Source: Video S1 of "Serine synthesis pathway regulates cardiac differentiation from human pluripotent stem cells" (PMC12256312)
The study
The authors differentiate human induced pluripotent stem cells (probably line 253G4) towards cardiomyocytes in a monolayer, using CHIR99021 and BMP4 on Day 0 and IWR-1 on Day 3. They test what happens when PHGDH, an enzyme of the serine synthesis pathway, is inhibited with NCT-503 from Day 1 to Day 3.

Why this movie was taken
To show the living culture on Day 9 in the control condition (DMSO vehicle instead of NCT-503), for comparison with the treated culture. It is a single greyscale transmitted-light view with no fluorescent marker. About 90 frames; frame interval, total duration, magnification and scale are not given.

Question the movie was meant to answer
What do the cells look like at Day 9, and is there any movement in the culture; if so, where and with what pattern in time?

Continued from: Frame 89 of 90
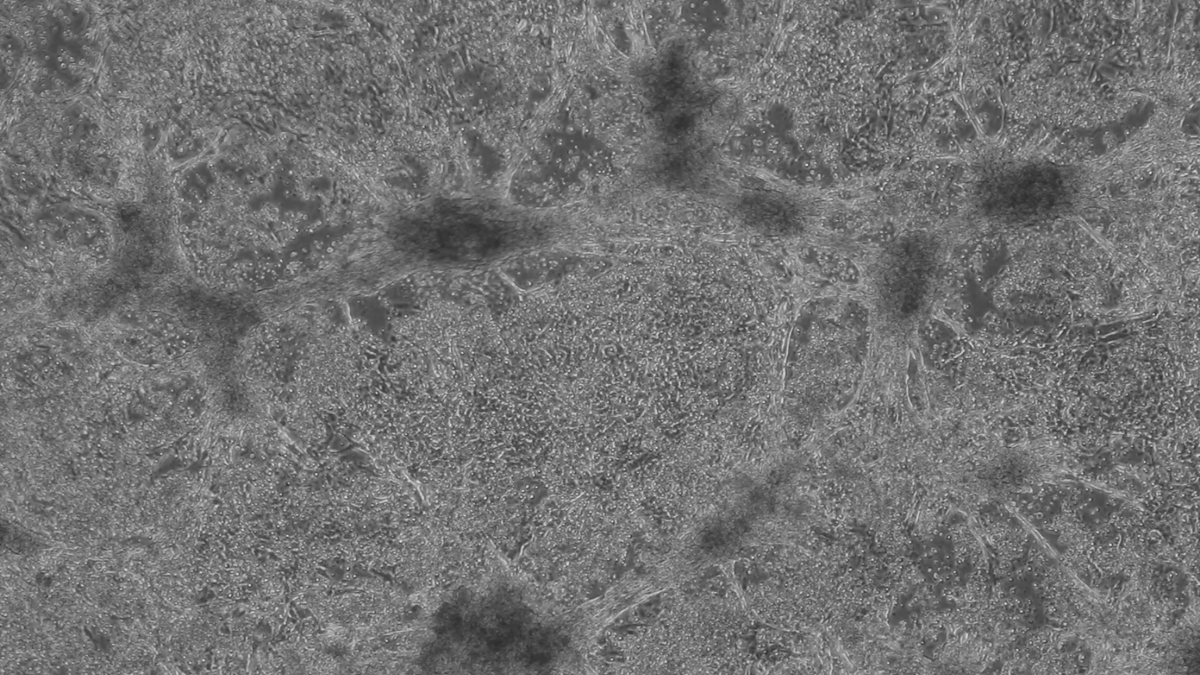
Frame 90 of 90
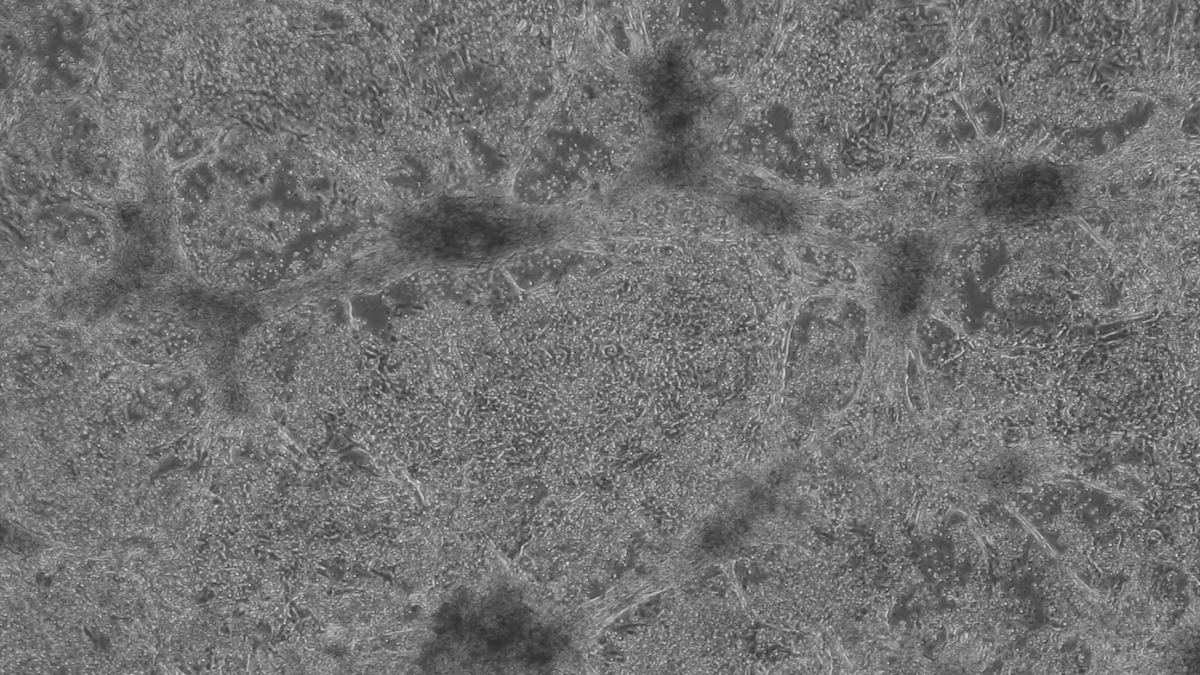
The tissue between the spindle-shaped and tall clumps keeps shortening as the junction relaxes, continuing the third convergence. In this single frame the spindle advances toward the tall clump, while the tall clump and its small neighbour come in by a smaller amount from the other side. The longer tether swings a little further upright but still leans toward the junction, with its foot nearly fixed, so the spindle has not finished its return. Recoil of the strands can aid this, but movement from both sides still favours active sarcomere shortening in between.

The movie ends mid-wave, as at frames 28 and 59. Nearly three cycles of about 31 frames show regular contraction travelling in one direction through clumps and strands, with the carpet mostly passive. That is functional evidence for cardiomyocytes by Day 9, probably in the vehicle control. It does not show their proportion, whether electrical conduction carries the wave, or any effect of PHGDH inhibition.

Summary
This Day 9 culture beats as a mechanically linked network, and contraction crosses it as a travelling wave. Each wave enters the view at the junction (onsets near frames 16, 47 and 78), shortens the strand and swings the spindle-shaped clump toward the junction (turns near 24, 55 and 86), then draws the spindle and tall clumps together (fastest near 26, 57 and 88). It goes on to the small neighbour (about 29 and 60) and to the clump with fanning strands, where it reaches the outer clump and the lower strand almost together (about 32–36 and 63–67; the movie opens in this phase). The crossing takes about 20 frames. A quiet phase of roughly 10 follows, in which little new shortening is visible.

Each region repeats after about 31 frames. In cardiomyocytes, calcium released after each action potential lets myosin pull on actin, and relaxation follows calcium removal; that is probably the motor here, although neither calcium nor sarcomeres were imaged. The order of local shortening, with compaction at several sites, supports active contraction along the whole path. Traction and recoil contribute throughout, and probably dominate the spindle's slow drift between waves. Thin carpet away from the strands stays in place and anchors them through tethers.

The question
At Day 9 the cells form opaque, multilayered clumps joined by aligned strands, within a granular carpet broken by gaps. The culture moves, and the movie answers this clearly. Movement is concentrated in the clumps and strands, with the spindle's swing largest (compare frames 12 and 24). It is regular, with nearly three cycles of about 31 frames, and neighbouring regions shorten one after another.

The movie answers cardiac identity only partly: rhythmic, ordered contraction strongly suggests cardiomyocytes, but their proportion is unknown. Without a frame interval it cannot give beats per minute, and it cannot confirm the vehicle assignment. The sister culture, listed as drug-treated, also moves rhythmically, with a cycle of about 21 frames. One field of each, with no known frame interval, cannot show that the drug changed the rate.

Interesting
1. The wave runs the same way in every cycle and takes almost two-thirds of it to cross the view. A pacemaker beyond the junction could drive it through slow conduction, or it could circulate and return outside the view; re-entrant waves arise spontaneously in rings of hiPSC-derived cardiomyocytes (PMC7070090). The direction is fairly certain, its cause is not. In hiPSC cardiomyocyte sheets, contraction need not follow the order of excitation (PMC7511828), so calcium or voltage mapping of the whole well is needed, with cutting of the strand to test for a circuit.

2. The lower-strand clump compacts and moves up toward the clump with fanning strands as that clump starts toward the outer clump, and the larger clump beyond is tugged a few frames later. The fanning strands reach toward the lower strand, so the wave may divide there. I am confident of the timing, less so of the electrical link. Voltage mapping with contraction blocked by blebbistatin would show whether excitation itself takes both branches.

3. Tethers swing about nearly fixed feet while the carpet deforms little. Non-beating cells, perhaps stromal, may anchor the muscle and store recoil. The anchorage is clear; the cell type is a guess. Troponin T and vimentin staining, plus laser cutting of tethers, would test it.

